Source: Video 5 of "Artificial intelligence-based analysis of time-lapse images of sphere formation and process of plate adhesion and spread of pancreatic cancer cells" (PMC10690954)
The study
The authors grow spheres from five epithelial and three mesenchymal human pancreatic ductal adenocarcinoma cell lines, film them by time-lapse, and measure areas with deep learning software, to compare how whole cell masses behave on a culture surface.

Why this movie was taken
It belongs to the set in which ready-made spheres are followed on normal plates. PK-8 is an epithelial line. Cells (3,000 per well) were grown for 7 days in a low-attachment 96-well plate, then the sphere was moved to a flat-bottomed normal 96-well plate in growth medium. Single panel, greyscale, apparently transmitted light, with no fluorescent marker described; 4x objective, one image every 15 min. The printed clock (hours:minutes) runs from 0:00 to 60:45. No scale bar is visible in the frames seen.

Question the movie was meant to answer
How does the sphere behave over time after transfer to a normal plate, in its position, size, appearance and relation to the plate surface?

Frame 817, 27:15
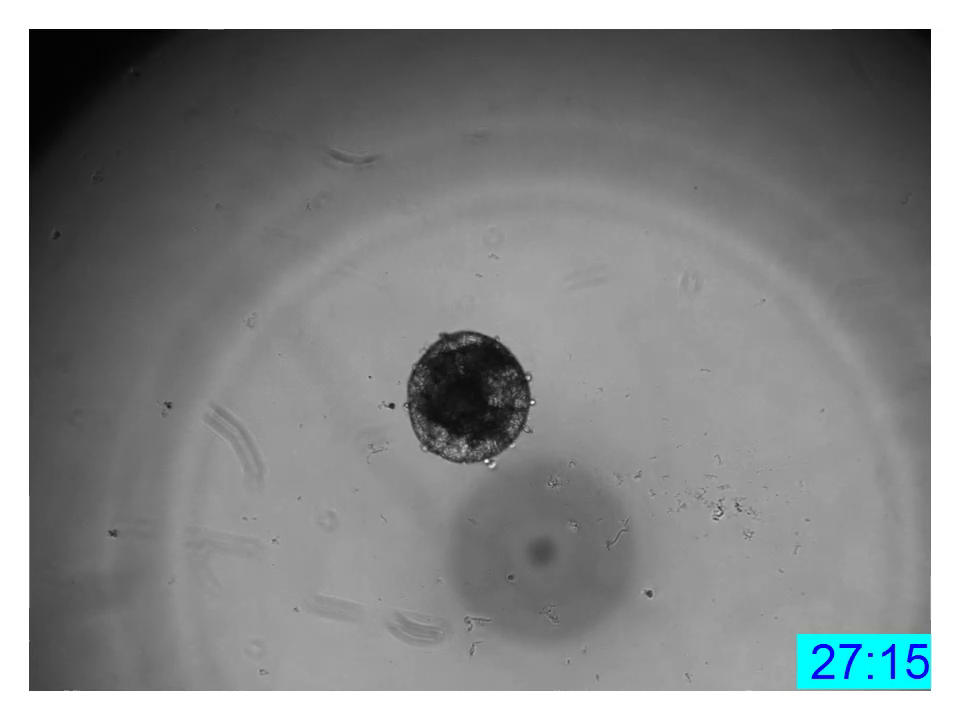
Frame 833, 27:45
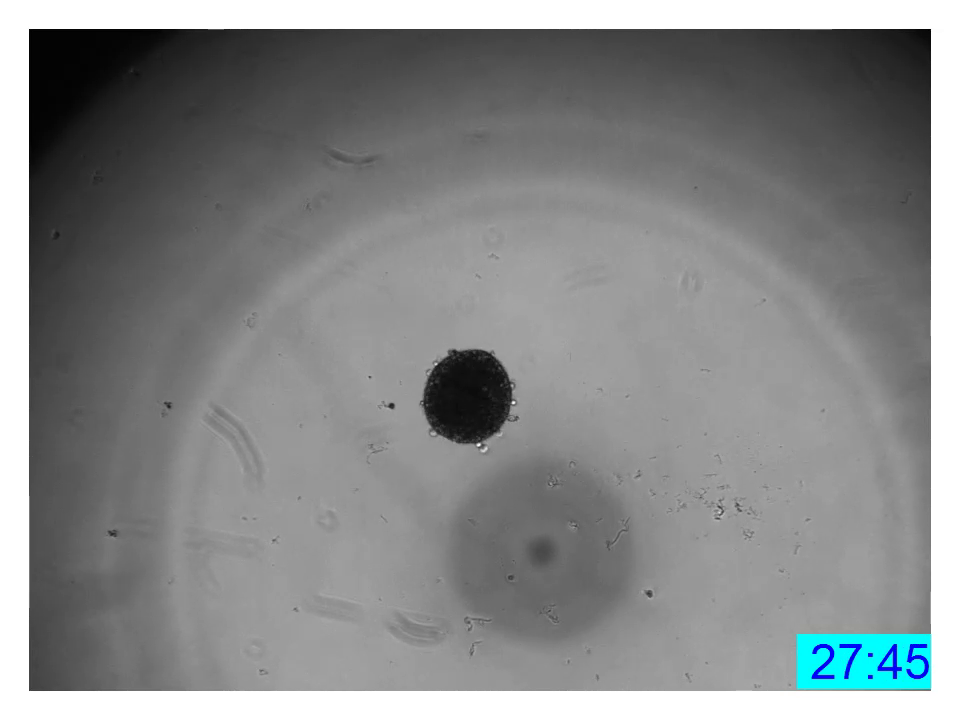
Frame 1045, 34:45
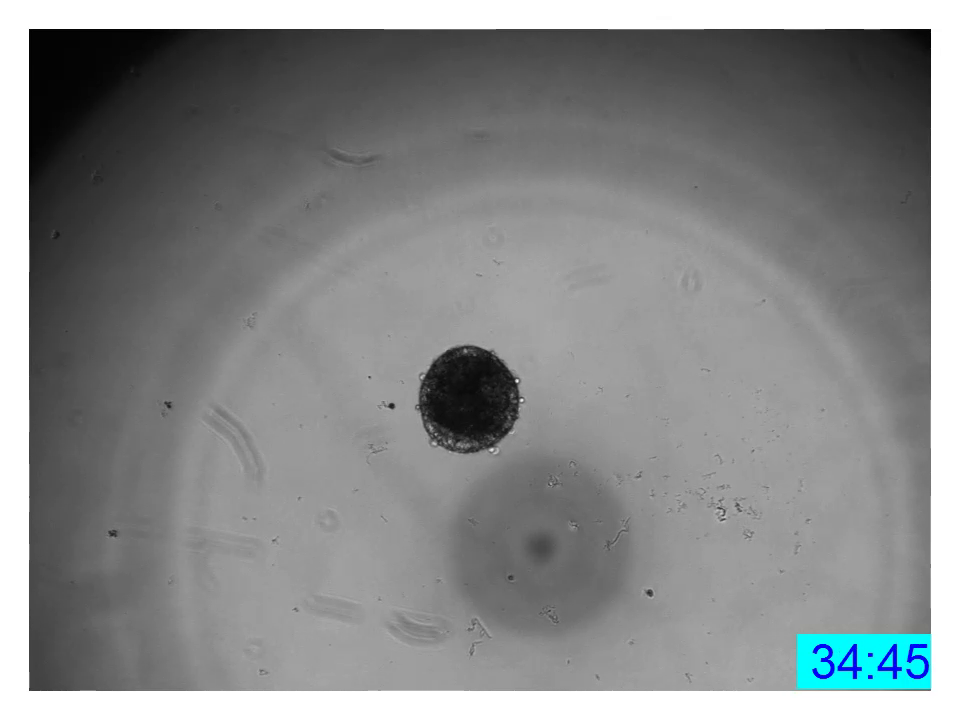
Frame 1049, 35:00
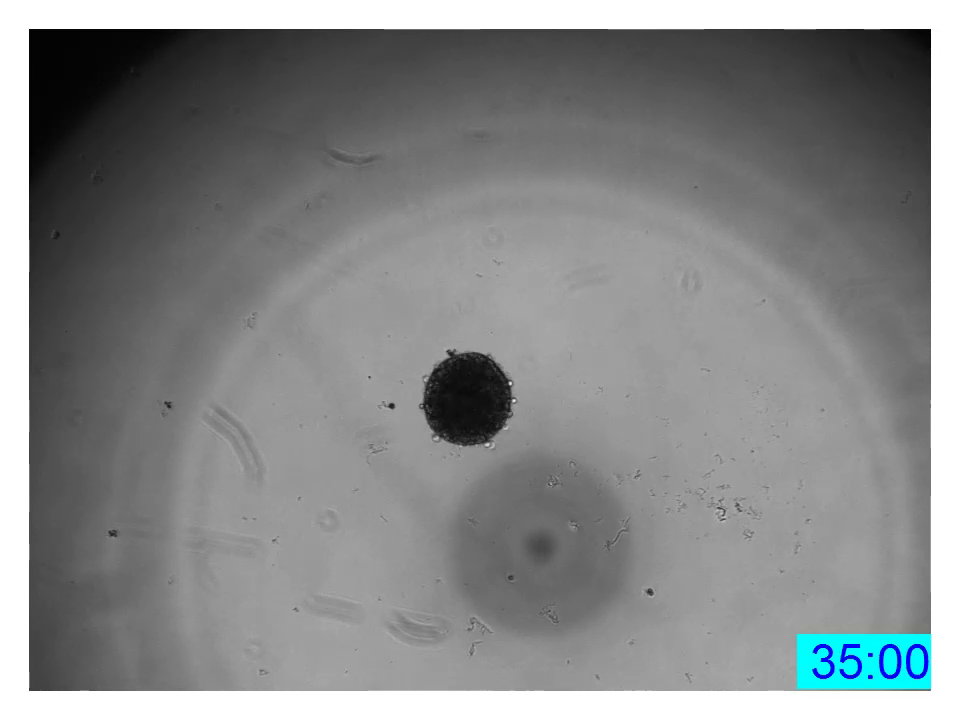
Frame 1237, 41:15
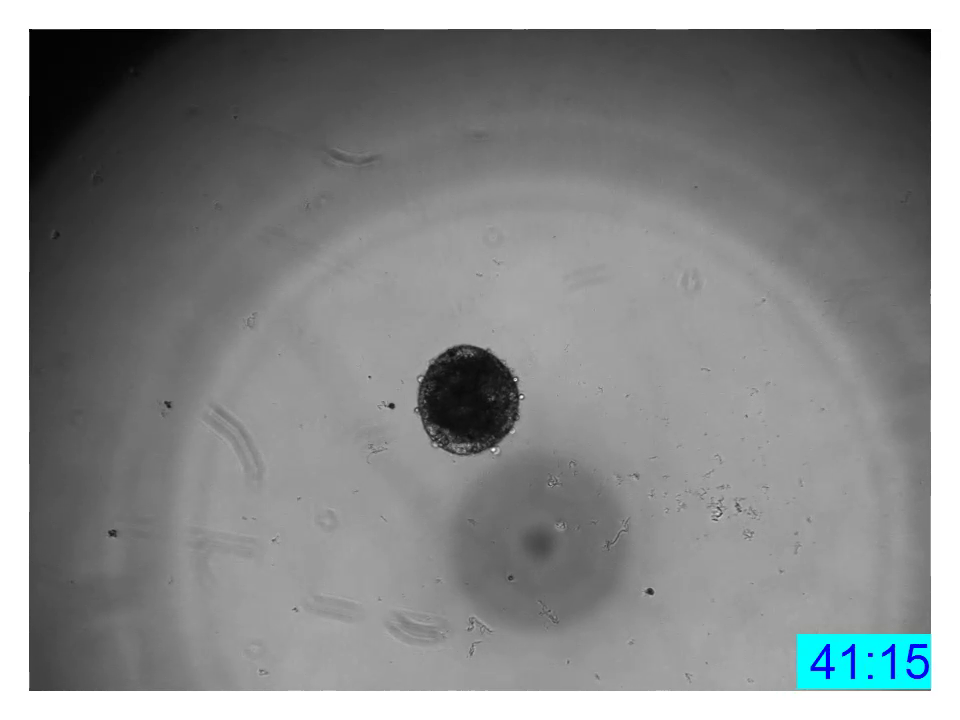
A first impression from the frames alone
Repeated slow filling and abrupt venting of a cancer cell sphere. Seen: the sphere swells over hours as translucent tissue opens around a dark core. It then shrinks to a compact dark ball within one or two imaging intervals, around 27:30, 35:00, 41:30 and 60:00, and refills after the first three. Known: secretory epithelia enclosing a sealed space can inflate osmotically and deflate when the seal opens; Hydra spheroids and some cysts do this. Inference: an outer PK-8 layer keeps or regains a duct-like barrier and inward ion and water transport, fails, reseals and pumps again. The background treats the sphere as a mass whose area is measured and predicts no oscillation. Division or inner-cell death alone cannot explain repeated reversal. A whole-surface actomyosin contraction remains possible.

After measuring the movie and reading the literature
Cancer cell ball repeatedly swells, then suddenly deflates
In this movie a floating ball of pancreatic cancer cells slowly swells and abruptly deflates four times in 60 hours, which the authors already report and plot as cysts that rupture and re-expand.

The tests that would prove the mechanism (a tracer dye, 3D volume, transport or myosin inhibitors) cannot be run on this film. What can be tested is whether the sphere swells and collapses, and it does: 4 of 4 claimed abrupt falls are real in this one sphere, and 3 of 4 are clearly refilled before the film ends.

Its outlined area doubles from 7091 to about 14600 pixels in 27 hours, then drops to about 7350 within roughly an hour. Further abrupt falls come near 35, 41.5 and 60 hours. Main one-step falls are 1940 to 4909 pixels against a usual step of about 80. Two slower, shallower falls, near 11.5 and 20.5 hours, were missed by the first reader.

The camera is not the cause: marks on the plate stay still and equally sharp at all four abrupt falls. The clear zones inside the sphere shrink in 6 of 6 falls and almost vanish in the abrupt ones, while the outline stays nearly round and the centre moves less than 3 pixels.

The best-supported reading is that fluid-filled cysts leak or rupture, close and refill. That is inferred from size and transparency. The breach, the resealing and the pumping are unseen. Two measurements do not help this reading: no extra debris appears outside the sphere at collapse, and shrinkage at the first fall is nearly equal in every direction, so no single hole is located and a contracting surface could look similar. Contraction alone still would not explain the lost clear zones or the slow partial leaks.

None of the five other movies opened shows such falls: at most 3.8% per sampled step after 8 hours, against 18 to 33% here. None is another floating PK-8 sphere, so they do not test repetition.

The source paper does. Section 3.4 describes repeated cyst rupture in PK-8 spheres and cites this movie. Figure 8A plots sawtooth traces for 3 of 3 spheres, and the green one (No. 2) matches my curve by eye. The Discussion and Conclusion repeat the claim.

The principle is known elsewhere too: pancreas and cholangiocarcinoma organoids inflate, suddenly collapse and expand again, modelled as secretion, critical pressure and rupture (PMC7903752). What is left is descriptive: near-linear refilling and a varying rupture size in one sphere, both already visible in Figure 8A. The observation stands, the venting idea agrees with the authors, the barrier and ion-transport part is untested, and the finding is not new.

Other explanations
1. Whole-surface actomyosin contraction as primary cause (about 6%). For: near-uniform radial shrinkage at the first fall. Against: fluid must still leave for translucent zones to vanish; 2 of 6 falls are slow and partial, as a leak would be. Recoil or contraction may assist. In a related organoid, contractility drugs did not collapse existing lumens (PMC11269295), which is indirect.
2. Constant volume with flattening, rounding or rotation (about 3%). Against: near-round outline before and after, centroid shift under 3 px, interior darkens. Not formally excluded: no 3D data.
3. Focus, stage, splice or segmentation artefact (under 1%): static marks unchanged, second segmentation agrees.
4. Growth or cell death alone (under 1%): cannot reverse repeatedly within minutes.
5. Medium osmolarity drift (under 1%): gradual, so does not give abrupt falls (inference).

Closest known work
PMC10690954 (opened): the source; same movie, same finding and same cyst-rupture explanation.
PMC7903752 (opened, passages), nearest outside paper: pancreas and cholangiocarcinoma organoids; an organoid inflates, suddenly collapses to about its initial size, then expands again; modelled as osmotic secretion, critical pressure, rupture and outflow. Differs: single-layer organoids rather than a matrix-free multicystic cancer cell-line sphere, a difference the source paper itself already supplies.
PMC11269295 (opened, passages): PDAC organoid lumens, one mechanism by fluid intake; no repeated rupture in the passages returned.
PMC7106758 (opened, passages): A818-6 pancreatic cancer hollow spheres and transport genes; no size cycling in the passages returned.
PMC12807866 and PMC8664257 (abstracts only): lumen pressure in pancreatic organoids; osmotic inflation cycles in Hydra.
Left as new: only descriptive detail (near-linear refill, variable rupture size) in one sphere.

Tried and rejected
Ejected debris as a sign of venting: no excess at events, and an earlier annulus count was flat. Single breach site from uneven shrinkage: first fall near uniform, later falls only mildly uneven, so not shown. Dark nub at the upper left after the 35 and 41.5 h falls: a lump was there before, so not proof. Fixed rupture size: rejected, peaks differ. First cross-movie segmentation failed by picking the frame border and was replaced. Videos 2 and 3 not opened (limit of five).

